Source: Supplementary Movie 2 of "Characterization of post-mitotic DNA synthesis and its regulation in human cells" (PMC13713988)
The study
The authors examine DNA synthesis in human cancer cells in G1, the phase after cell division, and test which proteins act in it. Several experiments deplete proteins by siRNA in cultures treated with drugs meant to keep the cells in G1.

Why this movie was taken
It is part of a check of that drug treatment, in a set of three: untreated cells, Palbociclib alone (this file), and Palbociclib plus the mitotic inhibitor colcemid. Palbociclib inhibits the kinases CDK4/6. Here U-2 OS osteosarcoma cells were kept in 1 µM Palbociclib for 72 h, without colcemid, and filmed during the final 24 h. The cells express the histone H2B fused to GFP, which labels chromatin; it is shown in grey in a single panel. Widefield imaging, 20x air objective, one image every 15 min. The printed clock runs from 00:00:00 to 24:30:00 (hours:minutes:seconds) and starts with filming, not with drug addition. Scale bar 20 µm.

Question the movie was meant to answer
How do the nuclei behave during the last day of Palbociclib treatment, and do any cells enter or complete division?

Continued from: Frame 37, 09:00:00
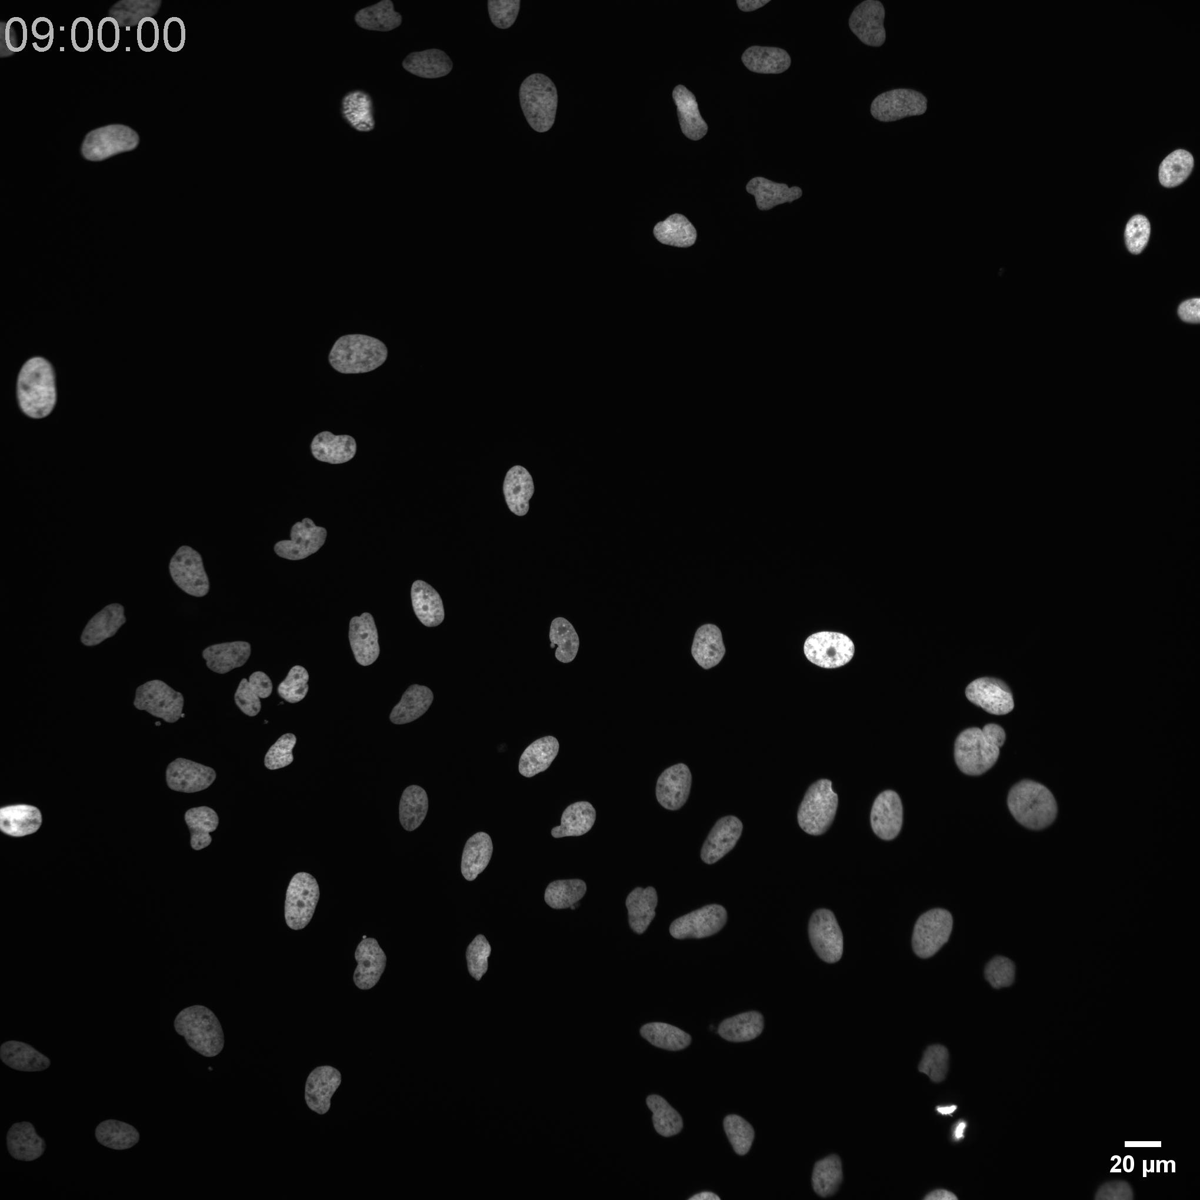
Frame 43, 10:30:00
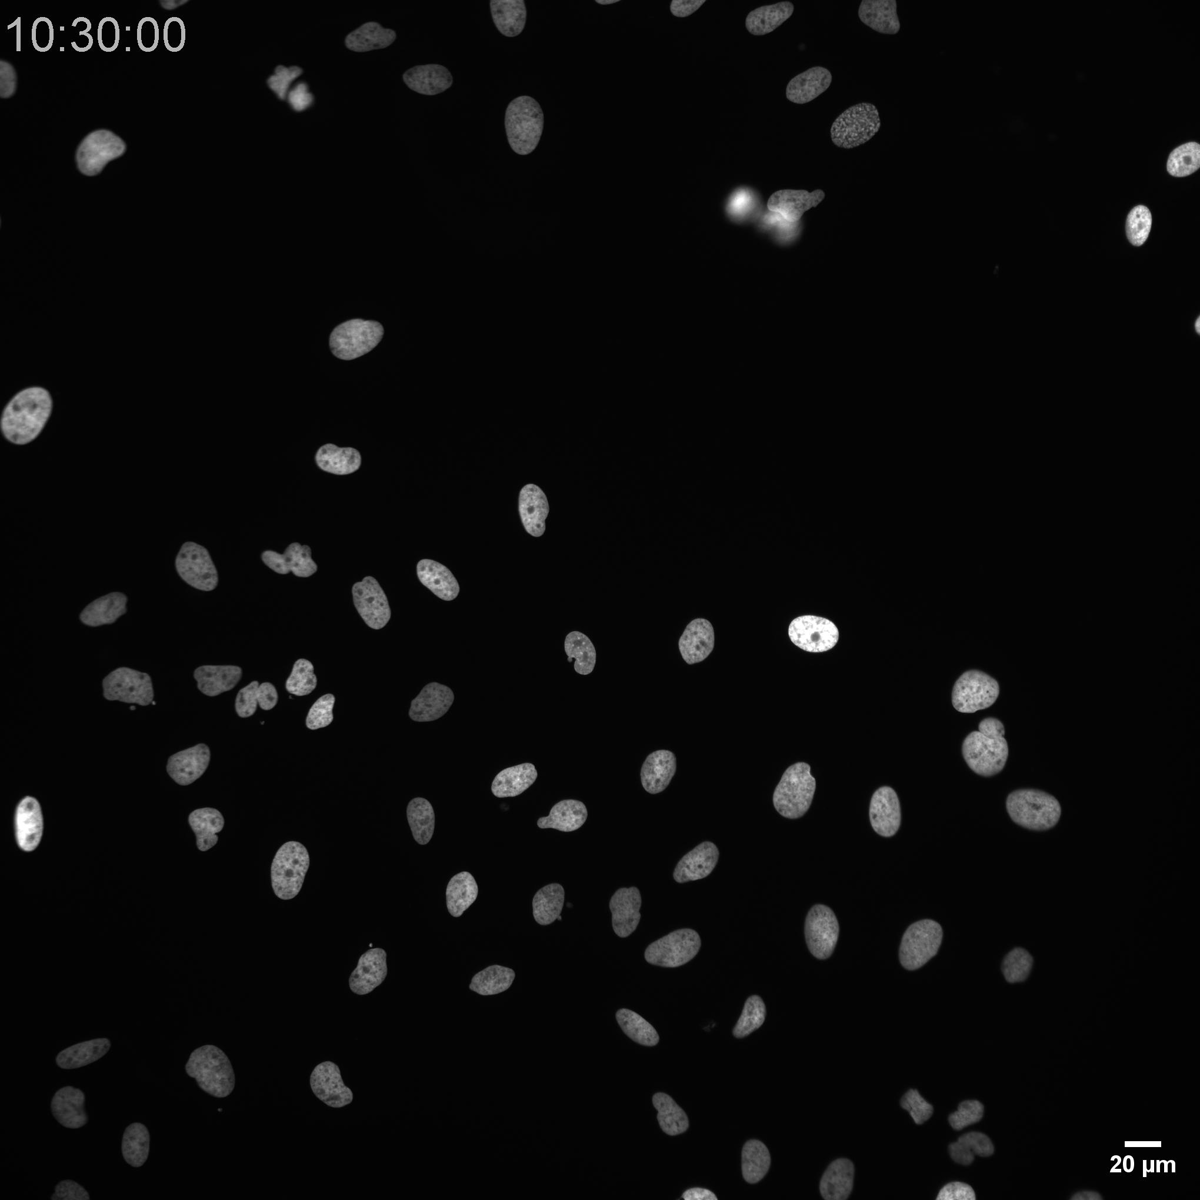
The fourth cell, in the upper group, divides too. Its clumped chromatin is a bright rounded body by 09:15, and at 09:30 it lies in two masses, one in focus and one well above it, as a tilted spindle would place them. The two then settle side by side as separate, lobed nuclei, which completes the fourth clear division and excludes apoptosis. Their irregular outlines leave segregation quality uncertain. The third division's daughters are decondensing into dim nuclei, one deeply lobed, so a clean-looking anaphase does not guarantee a smooth nucleus during early re-formation.

More cells appear to be leaving interphase near the top. One elongated nucleus turns granular at 10:00 and condenses into a bright body by 10:15. By 10:30 two bright, out-of-focus bodies lie beside the knobbed nucleus, and a neighbouring interphase nucleus has vanished. They could be one cell's separating chromatin or two rounded, detaching cells; death is also possible, so I do not count a division yet. Nearby, another nucleus has turned finely granular, probably early prophase.

Most other cells remain in interphase, so the G1 block is leaky rather than lost.

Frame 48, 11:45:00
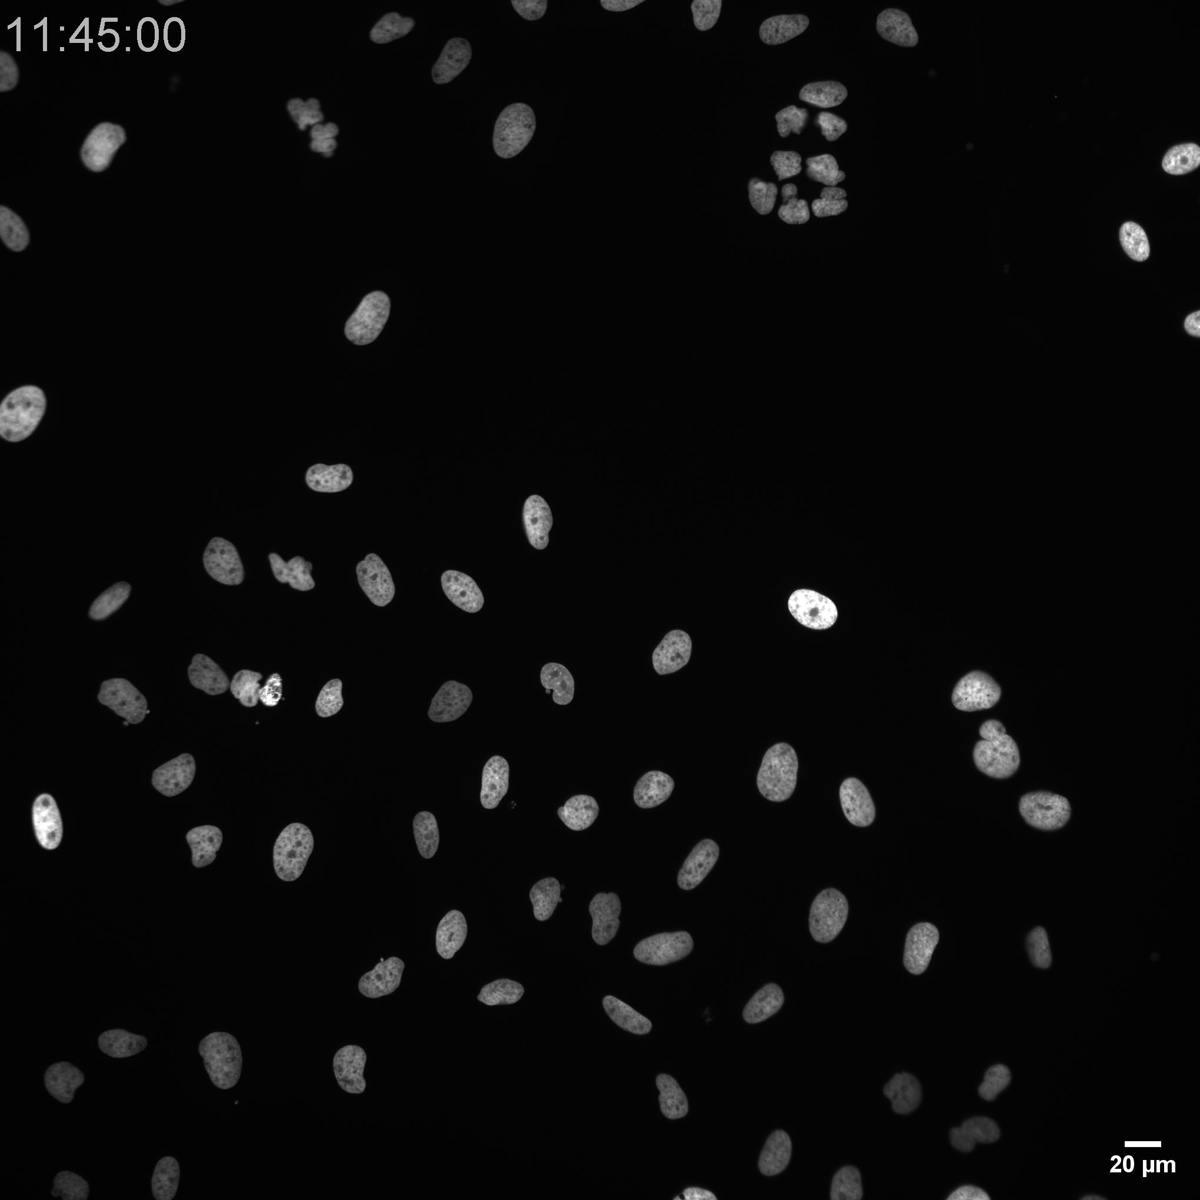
Three neighbouring cells near the top divide almost together, about 58–59 h into Palbociclib, so the G1 block leaks in a local cluster. The finely granular nucleus was in prophase: its chromatin compacts by 10:45, separates into two dense masses around 11:15 and becomes two lobed, decondensing daughters by 11:45. The two blurred bodies beside the knobbed nucleus were two separate mitotic cells, resolving my earlier uncertainty. By 11:15 they give way to a ring of nuclei, and by 11:45 five dim nuclei are there, matching four daughters plus the knobbed nucleus. That makes seven clear divisions. The timing suggests sister or cousin cells that inherited similar cyclin or CDK2 activity, but ancestry is not visible.

In the left-hand group, a small nucleus abruptly becomes bright and coarsely clumped by 11:45: prophase or apoptosis. The fourth division's daughters remain deeply lobed, possibly reflecting imperfect segregation. Most other cells stay in interphase.

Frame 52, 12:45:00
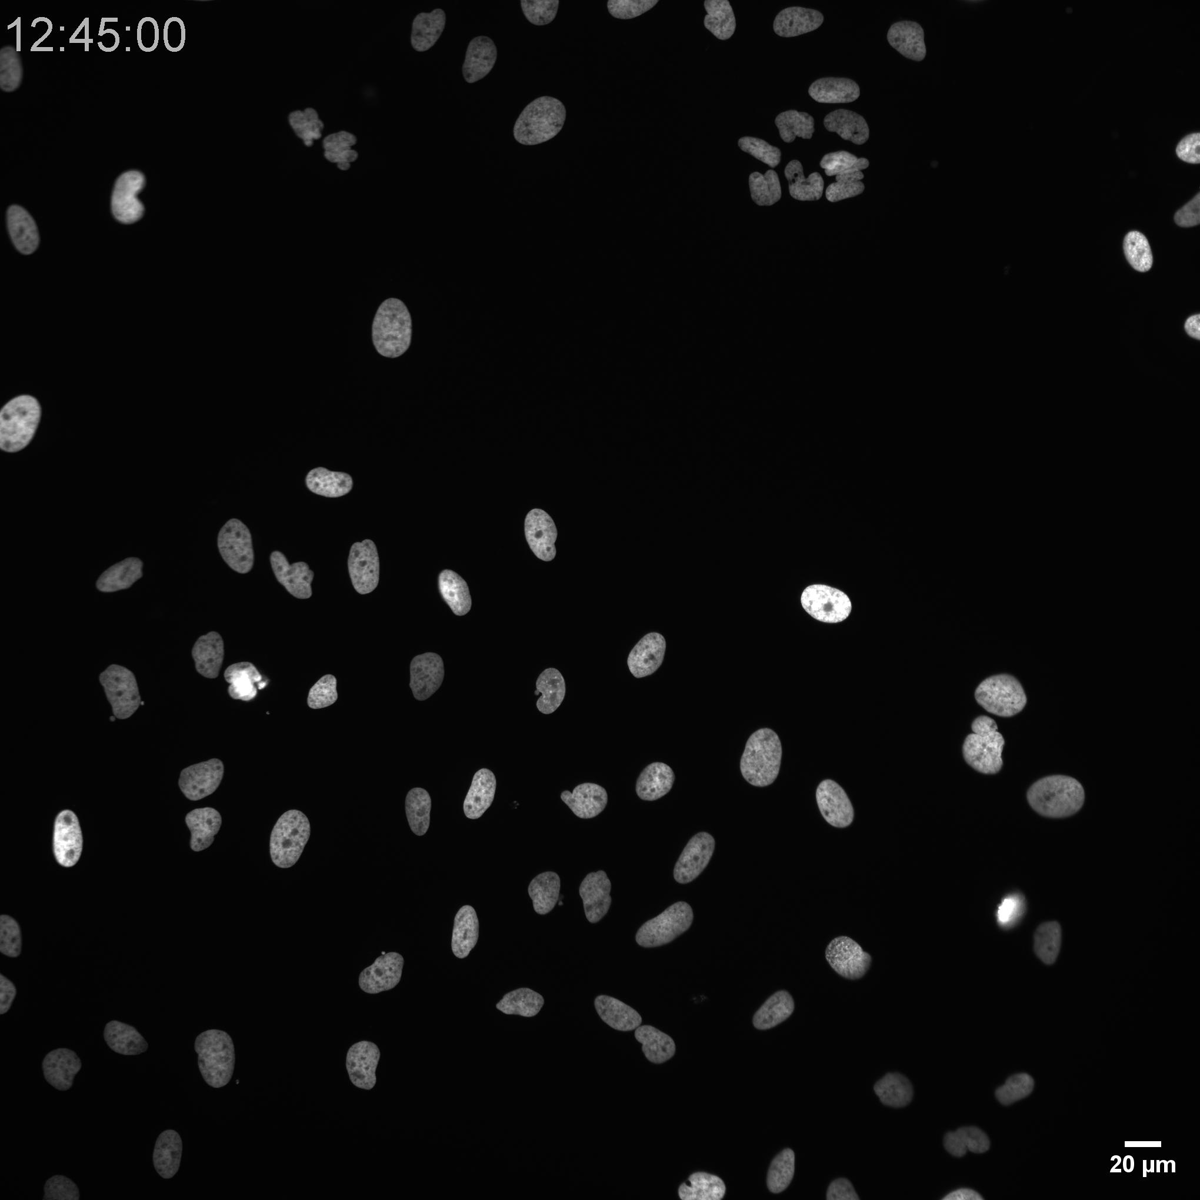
Two neighbouring cells on the right of the main group are probably entering mitosis about 61 h into Palbociclib, so the G1 block is still leaking. The first cell's nucleus is in interphase at 12:15. Its chromatin shrinks into bright clumps by 12:30, then into a short, dense, blurred bar by 12:45, probably a metaphase plate edge-on in a cell rounded above focus, though pyknosis is not excluded. The second nucleus becomes indented, then finely granular, as the earlier prophase nucleus did before dividing. Their near-synchrony again hints at shared ancestry, but does not prove it.

In the left-hand group, the clumped nucleus has not separated after an hour. Its chromatin is now an irregular, very bright mass with detached fragments against its lobed neighbour. That favours apoptosis, although delayed prometaphase with misaligned chromosomes is possible.

The fourth division's daughters move apart but stay deeply lobed, so their shape is not just a brief phase of nuclear re-formation. The clustered daughters near the top spread and enlarge. No new division is completed.

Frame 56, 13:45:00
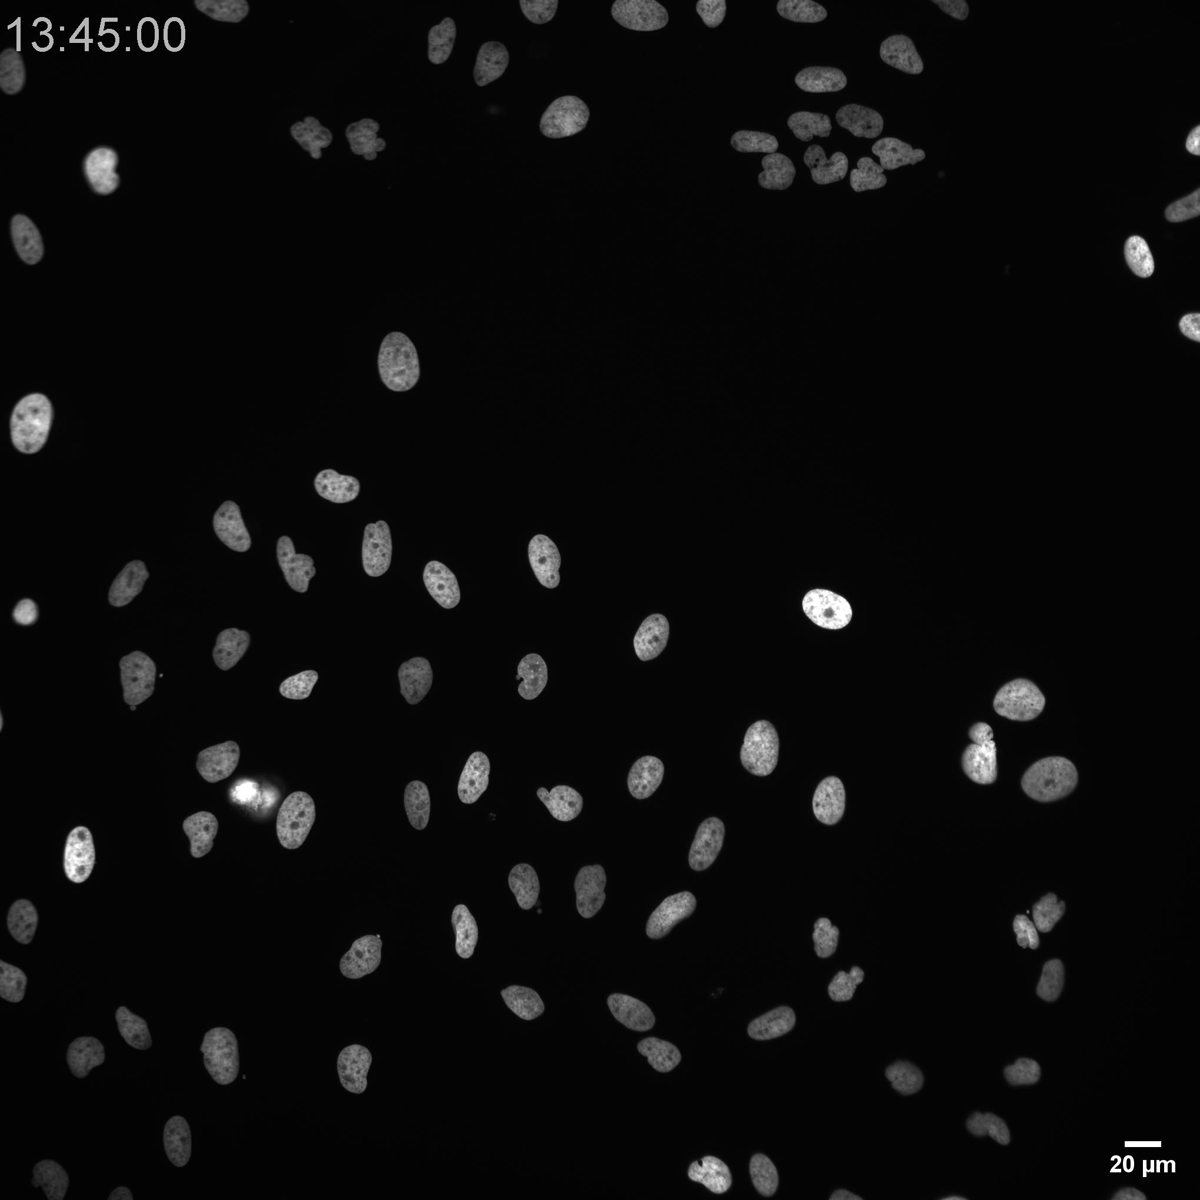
Both cells on the right of the main group complete mitosis about 61 h into Palbociclib, bringing the total to nine clear divisions. The first cell's dense bar was a metaphase plate, not pyknosis: its chromatin is in two masses by 13:00, one above focus, so the spindle was probably tilted. The second goes from granular chromatin at 12:45 to a compact mass at 13:00 and paired anaphase plates at 13:15, again a quick passage through the spindle checkpoint. By 13:45 all four daughters are decondensing into small, lobed nuclei.

In the left-hand group, the clumped chromatin still forms no daughters. It drifts roughly 60 µm, blurs as it lifts above the focal plane and ends as two unequal bright bodies, further favouring apoptosis with loss of adhesion. The lobed chromatin against it is no longer separable, so it may have belonged to the same dying cell.

The fourth division's daughters remain deeply lobed more than four hours on. Most other nuclei stay in interphase.

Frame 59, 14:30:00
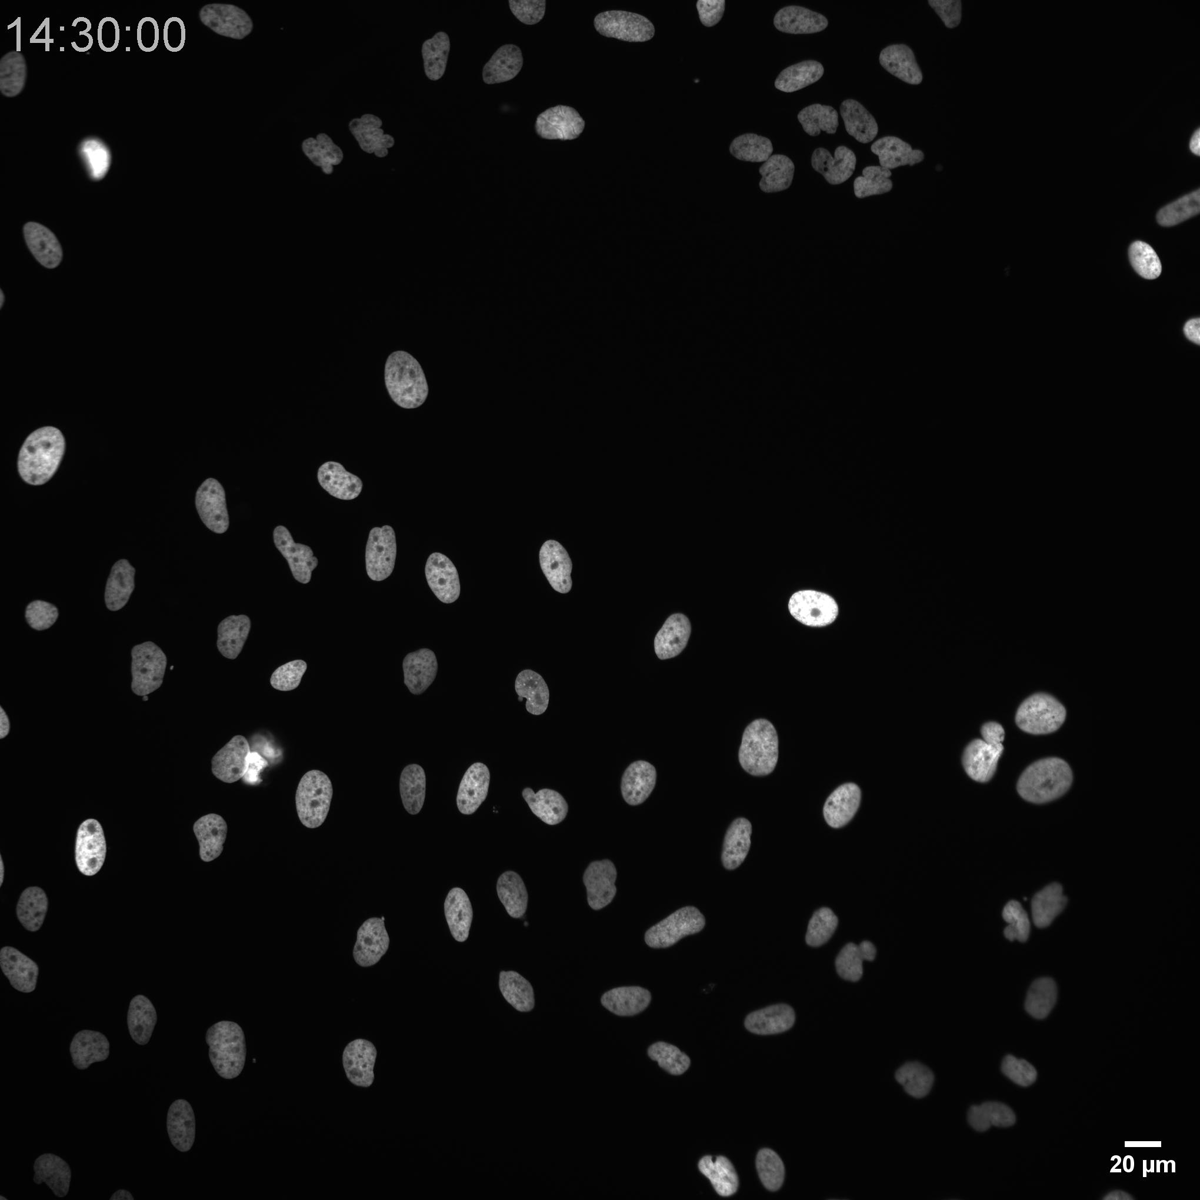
No further division is completed, but one cell near the upper left edge may be entering mitosis about 62 h into Palbociclib. Its kidney-shaped nucleus narrows from 14:00 and becomes a compact, very bright, blurred wedge by 14:30. A metaphase plate in a rounding cell would look like this, but so would a retracting or dying cell, so I leave it uncounted.

The two recent divisions on the right of the main group have proceeded into interphase. Their four daughter nuclei enlarge, and one smooths into an oval while others keep lobes or a bud, so nuclei recover shape at different rates. The fourth division's daughters are still deeply lobed after five hours.

In the left-hand group, the bright bodies still form no daughters. The denser one turns angular against a neighbouring interphase nucleus, which again favours apoptosis. At the left edge, a compact, smooth nucleus dims and spreads into a textured one, probably a rounded cell flattening or a new daughter. Most other cells remain in interphase.

